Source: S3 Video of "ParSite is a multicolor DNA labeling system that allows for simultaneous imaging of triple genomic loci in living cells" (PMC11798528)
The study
The authors build ParSite, a set of bacterial ParB proteins and short ParS DNA tags, to label and follow several genomic loci in living human U2OS cells.

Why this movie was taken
It is part of the test of three-locus labelling. The cell line carries three different tags downstream of the C3 repeat on chromosome 3: 8×ParSm at S1 (36 kb), 8×ParSc at S2 (89 kb) and the hybrid 8×ParSh at S5 (352 kb). This crop is for S5. Cells were transfected with dCas9-GFP/sgRNA-C3 (green, C3 repeat), TtParBm-HaloTag with JF549 dye (red) and TtParB-SNAP with 647-SiR dye (blue). The ParSh tag is designed to bind both ParB proteins, so red plus blue signal at one place appears magenta. Widefield z-stacks (200 nm steps) on a DeltaVision, all channels taken at each plane before the next. One merged panel, 50 × 50 pixels, 11 frames; total scan time 66 s, exact frame interval not stated. Scale bar 1 µm.

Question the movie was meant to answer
How do the red and blue signals at S5 behave relative to each other over time, and where do they lie relative to C3?

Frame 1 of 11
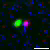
The system is a stretch of chromosome 3 in the nucleus of a living human U2OS cell. dCas9-GFP, guided by its sgRNA, crowds onto the C3 repeat and gives a landmark. The S5 tag, 352 kb downstream, is a hybrid ParS array meant to recruit both TtParBm-HaloTag and TtParB-SNAP. In bacteria, ParB recognises ParS, loads as a clamp and spreads onto neighbouring DNA, which is why a short tag can gather enough protein to be seen. The chromatin fibre between C3 and S5 is flexible and thermally agitated, so their separation should fluctuate. The test is whether both ParB proteins stay together as S5 moves, as expected if they sit on one piece of DNA.

At the start, C3 is a compact, bright focus, and about 0.54 µm away both ParB proteins overlap in one smaller focus, consistent with dual occupancy of S5. That spacing is far shorter than 352 kb of extended DNA (over 100 µm), so the intervening chromatin is folded. TtParB-SNAP also trails to one side of S5; clusters as large are scattered elsewhere in the nucleus, so this is probably noise or unbound protein. C3 itself gives no clear sign of ParB on the nearer S1 and S2 tags: the faint rim along its edge is about equally strong in both ParB channels and absent from its core, as video compression produces around a very bright spot.

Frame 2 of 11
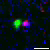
S5 keeps both ParB proteins over this interval: TtParBm-HaloTag and TtParB-SNAP still overlap in one focus about 0.55 µm from C3. The chromatin between the two loci has held much the same extension, with any shift only about a pixel. That is compatible with a fibre that jiggles locally but is restrained by its folding and by surrounding chromatin. If frames are evenly spaced, only about 6 s passed.

Within the S5 focus, TtParB-SNAP now leans to the side away from C3 while some TtParBm-HaloTag sits at another edge. Their centres differ by less than 0.1 µm, so noise or slight motion between channels probably explains this, rather than the two proteins occupying separate DNA. The TtParB-SNAP trail has broken up into different patches, which favours noise or unbound protein over a stable extension of the array.

C3 keeps its faint rim, with no separate ParB focus beside it, so occupied S1 and S2 tags remain undetected here.

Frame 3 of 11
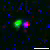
S5 shifts sideways relative to C3, so the line joining the two loci turns by about 5–6°, a displacement near 0.06 µm, while C3 hardly moves in that direction. Both ParB labels report the turn, and their separation from C3 stays at about 0.52–0.6 µm. The chromatin segment may therefore be pivoting more than stretching, though one step this small could also be jitter or position error.

Both ParB proteins stay on S5, and the lean within the focus has reversed. TtParBm-HaloTag now extends on the side away from C3, where TtParB-SNAP leaned before, while TtParB-SNAP reaches toward C3. A swap this quick, with centres still within 0.1 µm, fits noise or locus motion between the sequential channel exposures better than two proteins on separate DNA. The overlapping core persists, as expected if the hybrid array holds both.

A small TtParB-SNAP patch overlaps C3's lower edge, but similar patches occur as background elsewhere, so it does not identify S2.

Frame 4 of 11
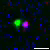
Both ParB proteins remain together on S5, and their signals now coincide closely, with centres about 0.03 µm apart against 0.08 µm before. The TtParBm-HaloTag projection away from C3 has faded to a faint edge, leaving a compact shared core with a little TtParB-SNAP still on the C3-facing side. If two separate DNA sites were drifting apart, that offset should have grown or persisted. Its fading instead supports noise or motion between exposures around one doubly occupied array.

The line from C3 to S5 has turned a further 3–4° in the same sense as in the last interval, this time mainly because C3 itself shifted by about half a pixel. The chromatin between them still spans about 0.55 µm, so neither compaction nor stretching is resolved. A second small step the same way makes slow pivoting of the segment slightly more plausible.

The TtParB-SNAP patch on C3's lower edge has largely gone, and no distinct focus marks S1 or S2. Those tags may be unoccupied, out of focus or absent from this chromosome copy.

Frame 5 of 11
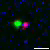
S5 still holds both ParB proteins, but TtParB-SNAP contributes about a third less signal than in the last frame, leaving TtParBm-HaloTag, which has not dimmed, dominant at its core. Some TtParB-SNAP may have left the hybrid array, since bound ParB can exchange with the free pool. Noise in the weaker SiR signal, dye bleaching or a small focus change would look similar, although a focus change would be expected to dim both labels. Only a decline lasting over later frames would favour loss.

The remaining TtParB-SNAP spreads to both sides of the core, and TtParBm-HaloTag fragments lie just below, yet the two centres coincide to within about 0.02 µm. This is the closest agreement so far, so the dimming comes without any sign of two DNA sites separating.

The C3 focus broadens slightly toward S5, yet the centres remain about 0.53 µm apart, so the intervening chromatin shows no resolvable change in extension. The axis joining them keeps most of the turn it made over the last two intervals.

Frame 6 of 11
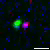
S5 again carries both ParB proteins in a strong shared core: TtParB-SNAP has recovered beside TtParBm-HaloTag. The dip in the last frame was therefore probably detection noise or a small focus change, not lasting loss or bleaching, though brief exchange with the free pool cannot be excluded. TtParB-SNAP now leans toward C3 and TtParBm-HaloTag away from it, repeating in weaker form the offset of frame 3. Because this lean comes and goes around a persistent overlap, it still fits one doubly occupied array.

The chromatin between C3 and S5 still spans about 0.55–0.6 µm, with no resolvable stretching or compaction, and the axis between them stays turned.

TtParB-SNAP without TtParBm-HaloTag forms a broader patch along C3's lower edge, the clearest so far. S2, which should recruit TtParB-SNAP, could lie there: a related U2OS line placed a tag 89 kb from C3 at 0.10–0.92 µm (PMC11109969). Yet the patch is about as strong as the largest background cluster in this frame and only neighbours the small spot of frame 3, so S2 is a weak guess.

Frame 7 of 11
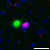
S5 keeps both ParB proteins in one compact core, and the offset between them has changed again. The TtParBm-HaloTag edge facing away from C3 has gone, and dim TtParB-SNAP now lies there instead, with more scattered below the focus. TtParB-SNAP has now leaned both toward and away from C3 while the core stayed shared. This is what noise or small motion between exposures would produce around one doubly occupied hybrid array, and it is hard to explain by two DNA sites drifting apart.

The chromatin between C3 and S5 still spans about 0.55–0.6 µm. C3 looks rounder and sits within a pixel of its last position, so the fibre shows no resolvable stretching.

The TtParB-SNAP patch on C3's lower edge has disappeared. A bound S2 tag would not be expected to lose its signal in one interval unless it left focus, so the patch is more probably noise or unbound protein.

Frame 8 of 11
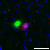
S5 still holds both ParB proteins, but their shared core is smaller and both labels dim together, TtParB-SNAP the more strongly. TtParB-SNAP has dropped out of the C3-facing upper corner, where TtParBm-HaloTag now dominates, and a faint tail containing both proteins extends from the lower side. One label separating from the other would leave two distinct centres, yet these remain within about 0.04 µm. Dimming in both channels is most simply explained by noise, or by S5 moving slightly in depth or between exposures, rather than by ParB leaving the array. Later frames would need to show continued decline to support unloading or bleaching.

S5 and C3 move in different directions here. S5 steps about 0.07–0.08 µm across the line joining the loci, while C3 slides about 0.05 µm, mainly along it, so the axis turns by another 5–7° and spacing stays near 0.55–0.6 µm. Drift of the cell or stage would carry both alike and cannot produce this turn. The step coincides with the dimming, which fits S5 moving, in depth as well as sideways, at the end of a flexible tether, although a dimmer focus is also located less precisely.

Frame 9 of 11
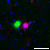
S5 recovers a compact core bright in both ParB proteins, so the weaker outline of the last frame was probably noise or a brief change in depth rather than ParB unloading or bleaching. TtParB-SNAP is back in the C3-facing upper corner where it had dropped out, and the faint tail has gone. TtParBm-HaloTag is now slightly favoured at the upper corner away from C3, another pixel-scale imbalance with no lasting direction. A dip that reverses while the core stays shared again fits one doubly occupied hybrid array, though fast exchange of single ParB molecules would not be resolved here.

The chromatin between C3 and S5 still spans about 0.55–0.6 µm. S5 steps partly back, by about 0.03–0.05 µm, while C3 shifts a similar amount the opposite way. The axis between them therefore swings back by 6–8°, undoing the extra turn of the last interval. The quick reversal fits thermal jiggling of a tethered segment, or position error while S5 was dim, better than directed movement.

TtParB-SNAP spots at C3's upper and lower edges are no larger or brighter than background spots, so they give no support for S1 or S2.

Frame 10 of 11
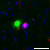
S5 still holds both ParB proteins, but they overlap less evenly than in the last frame. The shared core is narrower because TtParBm-HaloTag has dimmed by nearly a third, while TtParB-SNAP is steady and lies on both its C3-facing and far sides, with TtParBm-HaloTag alone along the upper edge. Because TtParB-SNAP flanks the core rather than moving off to one side, and the two centres stay within about 0.03 µm, this looks like noise or motion between exposures around one doubly occupied array, not separation of two DNA sites. ParB spreading along DNA flanking the tag is possible, but pixel-scale flicker cannot show it.

The chromatin between C3 and S5 still spans about 0.53–0.55 µm. C3 and S5 each shift by less than a pixel, in somewhat different directions, so the axis turns by 2–3°, too little on its own to establish independent movement.

C3's upper and outer edge still has only its faint rim, equal in both ParB labels. S1 should bind only TtParBm-HaloTag and S2 only TtParB-SNAP, so an equal rim that follows the bright edge points to an image effect rather than to those tags. A dim TtParBm-HaloTag patch below C3 resembles background.

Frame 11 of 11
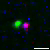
S5 ends the movie with both ParB proteins on it. Their shared core is broader and more even than in the last frame, as expected if the hybrid array is still well occupied. TtParBm-HaloTag now edges the side away from C3 and forms a short tail below, while TtParB-SNAP lies on the C3-facing side, another reversible pixel-scale offset. Across all 11 frames neither protein drifts steadily from the other. TtParBm-HaloTag at S5 shows no net decline, whereas TtParB-SNAP averages about a fifth lower in the last four frames than in the first four. Scattered TtParB-SNAP signal across the nucleus falls even more, by about 40%, and dCas9-GFP at C3 also fades slightly, so dye bleaching is a likelier cause than unloading from S5. Exchange of bound ParB with the free pool would be invisible here if replacement kept pace.

C3 and S5 both move by less than a pixel in the same direction, keeping about 0.55 µm between them; chromatin moving together or drift would look alike. Over about a minute, then, the fibre shows little net change in extension, probably because folding and surrounding chromatin restrain it. Its orientation did change: the C3–S5 axis ends turned by about 4–9° from the start, a relative shift that whole-cell drift cannot explain, although motion in depth may be hidden.

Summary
One chromosome 3 segment in a living U2OS nucleus carries two landmarks: the C3 repeat, marked by dCas9-GFP, and, 352 kb away, the S5 hybrid array, designed to bind both TtParBm-HaloTag and TtParB-SNAP. Natural ParB recognises ParS, clamps DNA and can spread, so a short tag can concentrate many labelled proteins.

Times assume even spacing, about 6 s per frame. At 0 s both ParB proteins share one focus about 0.54 µm from C3. Between about 6 and 18 s (frames 2 to 4), S5 shifts roughly 0.1 µm sideways relative to C3, turning the C3–S5 axis by about 7–10°. Most of the turn persists, with a brief further swing at about 42 s (frame 8) that reverses by 48 s. Projected separation stays at 0.52–0.61 µm. TtParB-SNAP dips at about 24 s and recovers by 30 s; both labels dim at about 42 s and recover by 48 s. At about 60 s both proteins still occupy S5. TtParBm-HaloTag shows no net loss; TtParB-SNAP ends about a fifth dimmer, alongside a larger fall in its scattered signal, probably from bleaching.

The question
TtParBm-HaloTag and TtParB-SNAP stay together at S5 in all 11 frames, beside C3 and on the same side of it, at about 0.55 µm projected distance. Their centres never differ by more than about 0.09 µm. The movie answers this clearly for co-localisation, but only partly for relative motion and 3D position. Frames 1, 4, 9 and 11 show the shared core well. Frames 2, 3, 6 and 7 show small offsets that reverse, unlike two DNA sites drifting apart. Colour detail comes in blocks about 0.13 µm wide, so these offsets cannot be interpreted. S5 moves little, so this is a modest test of co-movement. The overlap supports dual occupancy of one array but cannot show both proteins on the same ParS copy.

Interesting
1. S5 turns around C3 while their spacing barely changes. The segment may pivot more freely than it stretches, perhaps because loops or surrounding chromatin restrain it; in mouse embryonic stem cells, cohesin does constrain chromatin motion (PMC9729113). Confidence is low to moderate: both ParB labels report the turn and shared drift cannot cause it, but it is near the resolution limit and depth is hidden. Test with longer 3D tracking, fixed-cell controls and acute cohesin depletion.

2. S1 and S2 never appear beside C3. The faint rim there is equal in both ParB labels and probably an image effect. In the companion S2 Video, S1 lies on C3 and S2 about 0.4–0.55 µm away in every frame, with no clear two-label S5 focus. Simple crowding against C3 is therefore a weak explanation for S2. The tags here may be unoccupied, out of focus or carried on a different chromosome copy. Their absence is fairly certain, its cause is not. Test with separate channels, full stacks and allele-specific genotyping or DNA FISH.

3. C3 and S5 each remain one focus. This locus may be unreplicated, or its sister copies may be held too close to resolve. Single foci are clear at this resolution, but cell-cycle stage is a guess. Test with a PCNA marker and tracking from G1 through G2.

